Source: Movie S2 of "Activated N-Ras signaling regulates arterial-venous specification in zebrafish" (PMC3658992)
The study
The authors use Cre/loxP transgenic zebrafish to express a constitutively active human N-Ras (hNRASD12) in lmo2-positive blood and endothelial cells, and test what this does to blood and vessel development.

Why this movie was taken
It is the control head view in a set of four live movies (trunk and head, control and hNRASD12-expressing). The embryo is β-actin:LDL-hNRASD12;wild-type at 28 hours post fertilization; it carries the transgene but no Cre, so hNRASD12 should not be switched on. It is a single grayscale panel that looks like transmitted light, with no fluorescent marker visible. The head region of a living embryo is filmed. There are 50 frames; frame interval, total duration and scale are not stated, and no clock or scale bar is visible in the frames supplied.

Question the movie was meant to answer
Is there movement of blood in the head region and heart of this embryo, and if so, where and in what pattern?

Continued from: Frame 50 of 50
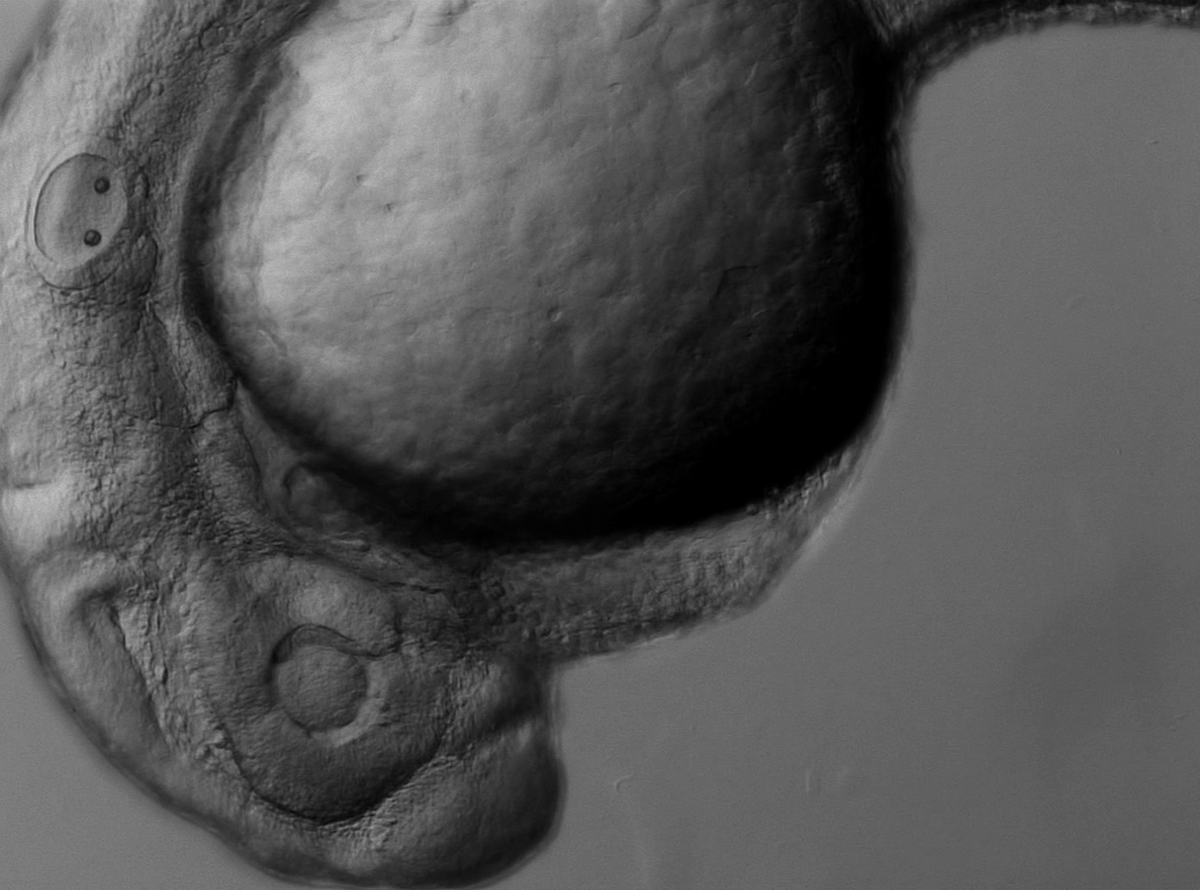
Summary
In normal zebrafish embryos at about 28 hours, a tubular heart draws primitive erythrocytes from the broad venous space over the yolk and drives them toward head and trunk. Here the heart behind the eye passes twice through the same smooth sequence: clear interior (frames 1, 25 and 44), rounded loop (frames 5–10, 28–32 and 46–50), cell-sized granularity (frames 13–17 and 35–37) and oval outline (frames 20–24 and 38–43). Granularity probably marks filling, and its loss contraction. The embryo drifts slowly one way, which cannot produce this repeating sequence.

Blood cells over the yolk stream toward the heart in every frame, and single cells pass through a head vessel. One heart cycle takes roughly 17–24 frames, depending on the stage compared. Without a frame interval no absolute rate follows, but if the heart beats at the 1–3 Hz usual for early embryonic hearts (PMC9409458), filming was at tens of frames per second.

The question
The movie answers yes for heart, yolk and head. The heart beats, shown by frame 36 repeating frame 15 and frame 29 repeating frame 5. Over the yolk, cells move continuously toward the passage between eye and yolk, about a third of a cell diameter per frame farther out and half near the eye; a faster stream, probably the common cardinal vein, crosses the yolk flank toward the heart.

In the head, cells run along a channel between eye and brain, from the forebrain side to the rear of the eye, most at about two-thirds of a diameter per frame. This is probably the primordial midbrain channel, a vein. Fast-moving cells also mark a channel from the rear of the eye past the otic vesicle toward the yolk, and a branch above the eye, but they move too far between frames for a secure direction. Flow in the aortic arches is not resolved, and no cell can be followed through the heart.

The companion head movie listed as the hNRASD12-expressing embryo shows packed cells on the yolk that stay in place and no comparable streaming in the head. The flow here therefore fits the control label and makes a file mix-up unlikely, although one embryo of each kind cannot establish the effect of hNRASD12.

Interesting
First, one cell in the channel between eye and brain creeps forward from about frame 8 to the end while faster cells overtake it (frames 21–27). It could be an erythrocyte slowed near the wall or a primitive macrophage or other cell rolling on endothelium. Confidence in any identity is low; gata1 and mpeg1 reporters with kdrl-labelled endothelium would distinguish them.

Second, inflow beside the eye is continuous but may speed up around frames 20–26 and 37–39, near the inferred contractions. This could reflect suction from the heart or tissue motion added to cell motion. Confidence is low; high-speed imaging of gata1:DsRed cells with myl7:GFP hearts would test it.

Third, successive clear stages are 24 and then 19 frames apart. The early beat may be slightly irregular, or frames may not be evenly spaced. Confidence in irregularity is low with two cycles; a longer time-stamped recording would decide.

